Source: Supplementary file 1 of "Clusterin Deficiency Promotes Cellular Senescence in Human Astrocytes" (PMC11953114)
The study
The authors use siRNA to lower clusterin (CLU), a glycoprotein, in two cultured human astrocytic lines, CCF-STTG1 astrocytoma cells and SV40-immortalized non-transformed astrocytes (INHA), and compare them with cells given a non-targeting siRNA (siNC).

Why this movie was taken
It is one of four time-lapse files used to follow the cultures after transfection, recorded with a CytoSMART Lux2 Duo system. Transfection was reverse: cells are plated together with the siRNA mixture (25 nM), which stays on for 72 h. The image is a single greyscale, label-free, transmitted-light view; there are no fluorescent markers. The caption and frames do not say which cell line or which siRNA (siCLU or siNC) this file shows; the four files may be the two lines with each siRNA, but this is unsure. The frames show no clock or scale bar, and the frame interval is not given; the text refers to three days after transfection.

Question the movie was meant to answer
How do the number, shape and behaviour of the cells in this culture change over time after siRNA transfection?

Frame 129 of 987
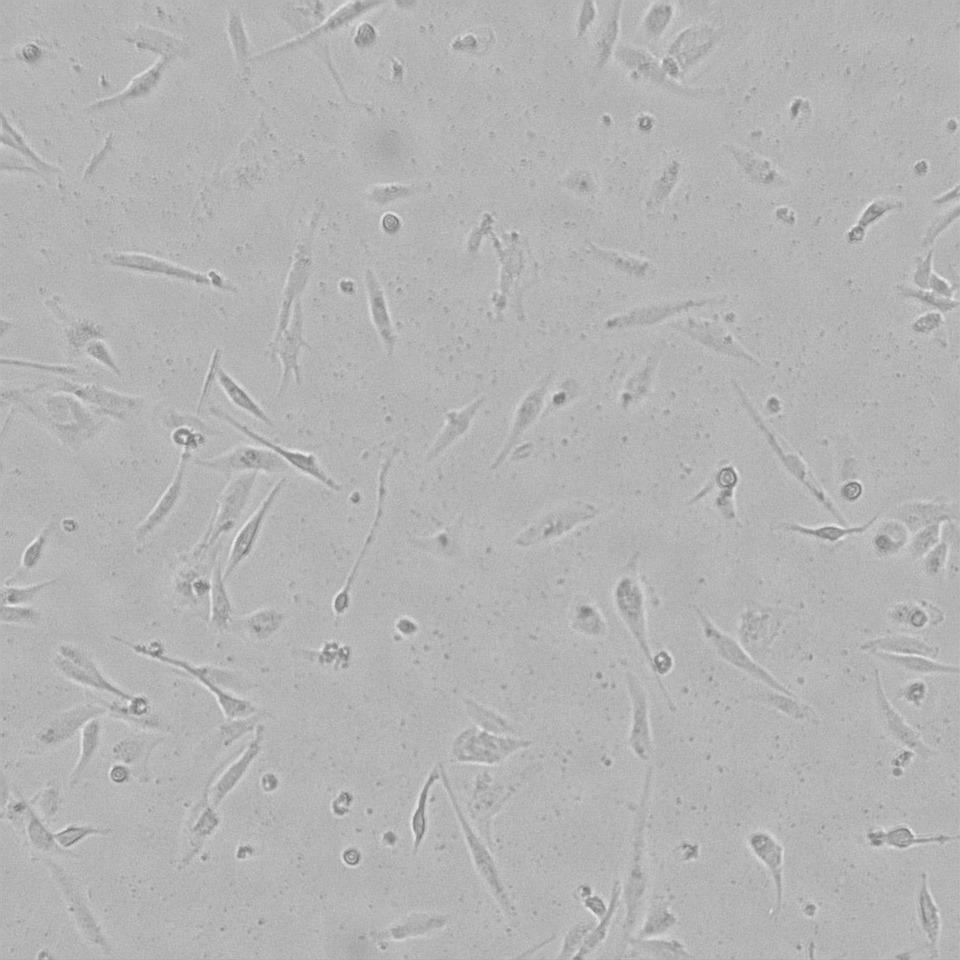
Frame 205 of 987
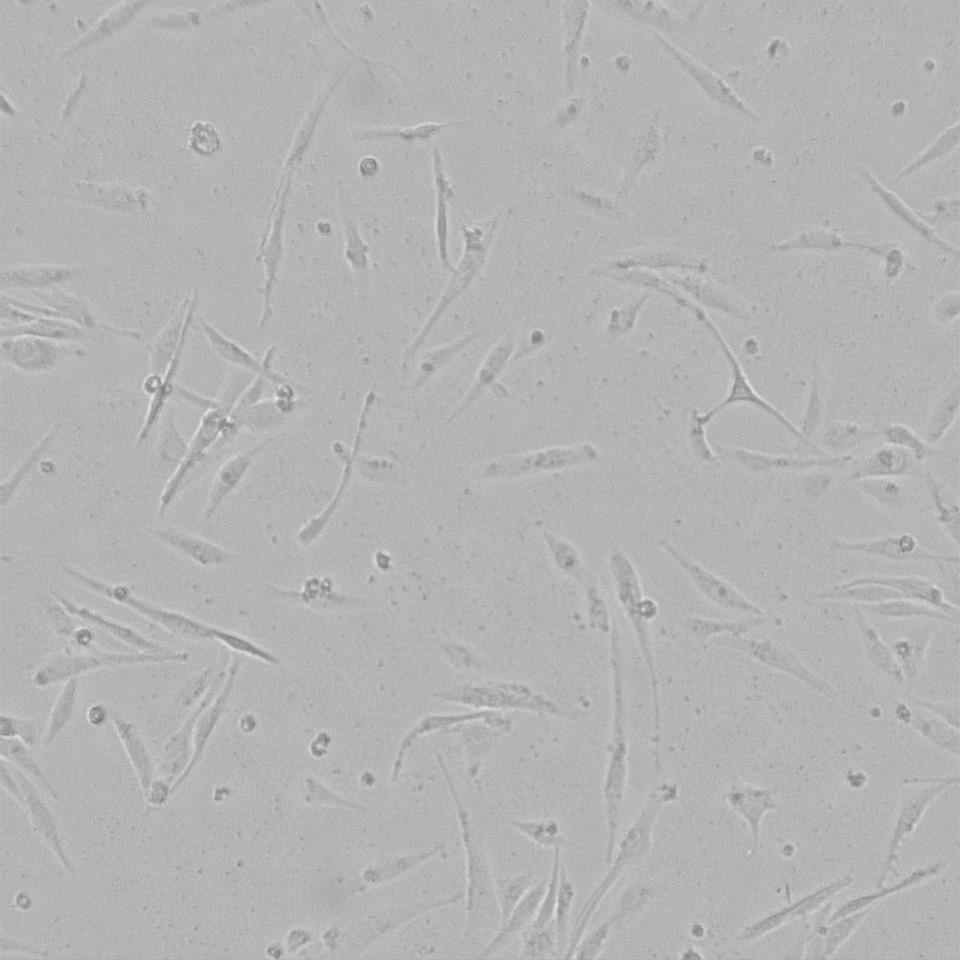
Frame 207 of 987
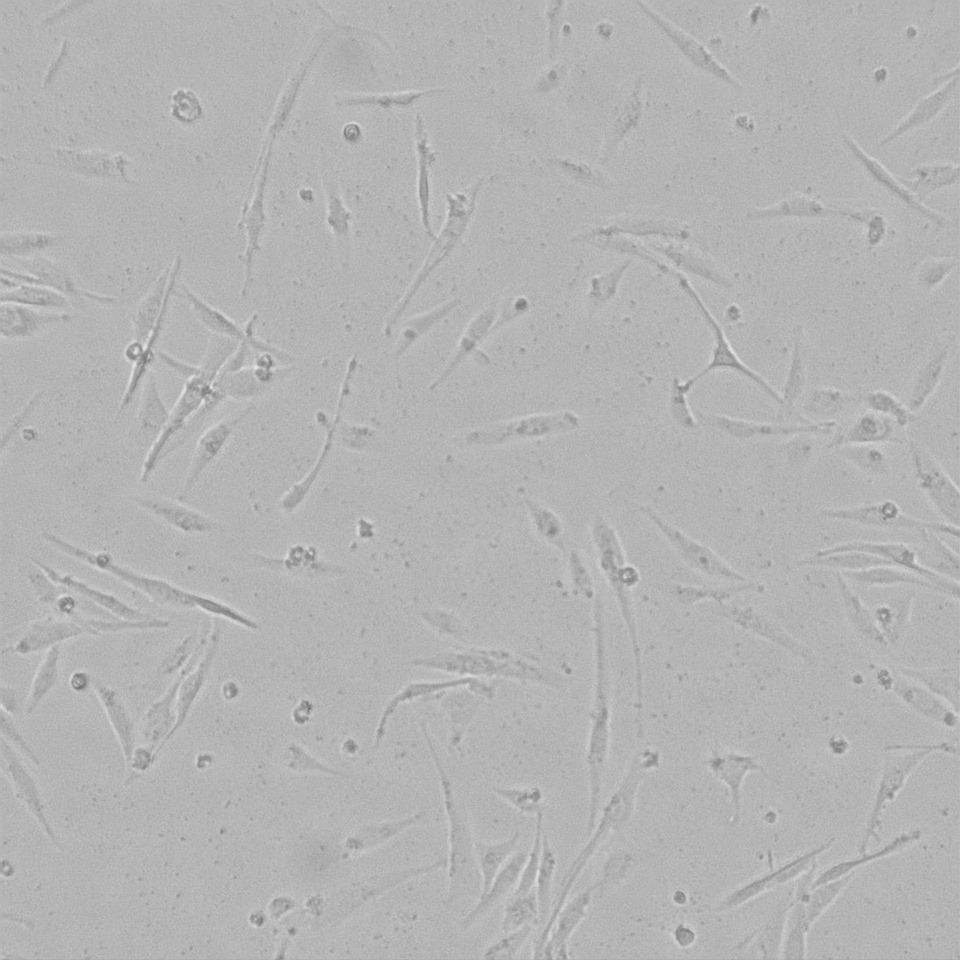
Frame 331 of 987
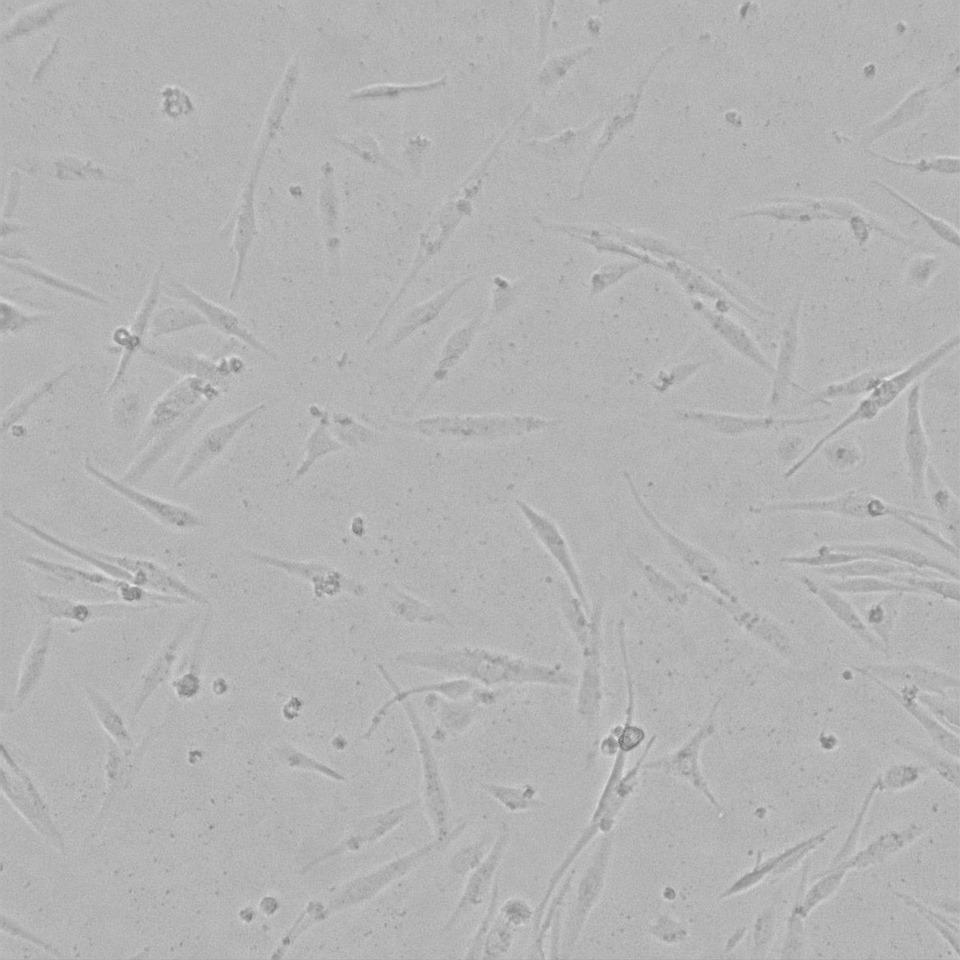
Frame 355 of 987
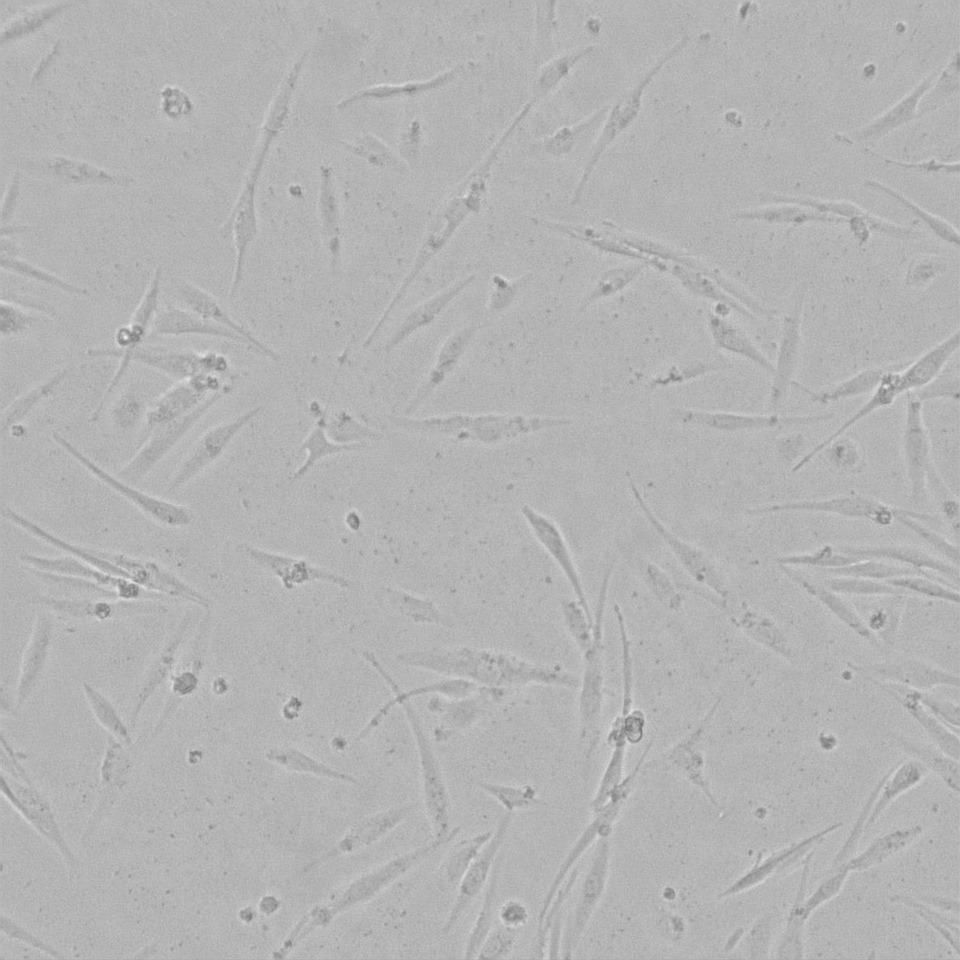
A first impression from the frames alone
Cells carry apoptotic-looking clusters for hundreds of frames without visibly clearing them. Seen: a multi-lobed cluster stays on one spread cell from about frame 113 to at least 508, shifting between sides and ends of the cell while that cell extends now one way and now the other. Other spindles keep round riders equally long. Known: astrocytes are phagocytic, and extracellular clusterin has been reported to promote clearance of dead-cell debris. Inference: prolonged carriage without shrinkage could be binding without completed engulfment, a possible phenotype of low clusterin that growth counts would miss. The siRNA here is unknown, and slow clearance may be normal for these lines.

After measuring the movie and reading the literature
Astrocytes carry debris clumps for hundreds of frames
One crawling astrocyte carries a clump of what look like dead-cell fragments for over 430 frames, but a cell in the faster-growing sister culture does the same, the clump shrinks no more than debris lying on the dish, and astrocytes are already known to keep dead cells without breaking them down.

What cannot be tested comes first. These brightfield movies cannot show whether a clump is dead, or whether it lies on or in the cell, and the files carry no siRNA labels. The clusterin part of the claim is therefore untested, and the one comparison possible is contradictory: compact objects last longer in the presumed knockdown in one pair of movies and less long in the other.

What is seen is clear. One lump of several lobes rides one slender cell from frame 97 to at least 529, moving between its sides and ends, until the field of view jumps at 531. A beaded body is already there at frames 5-13, just after plating, so it was probably brought in with the cell suspension. One mitosis suggests about ten minutes a frame, hence perhaps three days; this is an inference.

Does the lump shrink? Its apparent size falls 42% and later rises. Two debris bodies lying on the dish fall 28% and 45% over the same frames, so the fall does not exceed that of debris with no cell. The later rise is larger than theirs and unexplained. Riders do travel with cells: six labelled on-cell clumps ranged 46-114 pixels, five free ones 12-24. All five free ones lasted hundreds of frames as well, so long survival alone says little about failed eating.

The sibling movies matter most. Movie 2, which shares its disturbances with this one and is probably the partner well, has one near-identical clump on a spindle from frame 53 to 529. Riders are visible in movies 3 and 4 too, three of the ten longest tracks in each, though in movie 4 the carriers are hard to name. Against an entirely ordinary reading, movie 1 has the most shrinking tracks and longer survival than movie 2; with one well each and a tracker that mixes debris and live cells, I give this little weight.

I found no mention of carried debris in the parts of the source paper I read, nor in Figs 1 and 2 or the supplementary text. The behaviour is known elsewhere: human astrocytes hold corpses without measurable loss from day three to day seven, and mouse astrocytes gather corpses that are not acidified within three days. Clusterin helps macrophages eat late apoptotic cells, while its loss increases fibril uptake by astrocytes. The best filing is ordinary debris retention by weakly digesting cells.

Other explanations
(1) Low clusterin delays clearance (first reader's inference): about 10%. For: pair 1/2, fraction of objects still tracked at 200 frames 0.57 (bootstrap 0.47-0.69, n=94) against 0.39 (0.28-0.49, n=116). Against: pair 3/4 goes the other way, 0.31 (0.24-0.38, n=200) against 0.41 (0.30-0.51, n=153); 1 of 2 pairs agrees and 1 opposes. The tracker mixes debris, live cells and swaps, so it neither proves nor excludes a modest effect. Lower clusterin increases alpha-synuclein fibril uptake by astrocytes, the opposite direction for another cargo.
(2) Live blebbing, or beads belonging to the carrier: about 8%. For: beads lie at the edges of spreading cells around frames 9-33. Against: the target keeps lobes for over 400 frames while the carrier changes shape; in movie 2 a nucleated cell and its cluster are separate by frame 501 (1 case).
(3) Reagent or serum aggregates: about 5%. For: reagent is in all wells. Against: lobes are of cell-fragment size and the clump lies among seeded cell clumps. No stain tests it.
(4) Artefact or a mis-followed object: about 2%. Against: two tracking methods agree.

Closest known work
Nearest: PMC10276914 (opened). Human iPSC astrocytes ingest UV-killed neurons and the number of condensed nuclei does not change from day 3 to day 7. Same: prolonged retention by human astrocytes. Differs: known corpses, quantified uptake, no spindle-shaped carriers.
PMC3312890 (opened). Mouse astrocytes drag corpses towards the cell body, engulf them, and do not acidify them within 3 days. Same: gathering and retention; some look only attached. Differs: engulfment proven, astrocytes do not migrate.
PMC4917652 (opened): clusterin binds late apoptotic cells and raises their phagocytosis by macrophages; cites Bartl 2001 on nonprofessional phagocytes (not opened).
PMC7821254 (opened): clusterin loss raises alpha-synuclein fibril uptake by astrocytes.
Left as new: only the label-free view of carriage by moving CCF/INHA cells. No direct test of clusterin loss on corpse uptake by astrocytes was found in three searches.

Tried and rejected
Full-resolution registration and detection scripts gave no output (a check failed on a library option) and were redone on binned images. The survival comparison was not accepted as a clusterin effect: 1 of 2 pairs in each direction, mixed object types. Last/first-quarter area ratio of long tracks (medians 0.89, 1.32, 1.13, 1.88) is not accepted as clearance because contrast, crowding and swaps change late, though it does single out movie 1 as the only one with a median below 1. My first idea that the early 40% fall meant compaction or lost material was dropped once two free bodies fell similarly. Texture coverage was rejected as proof of siRNA identity.

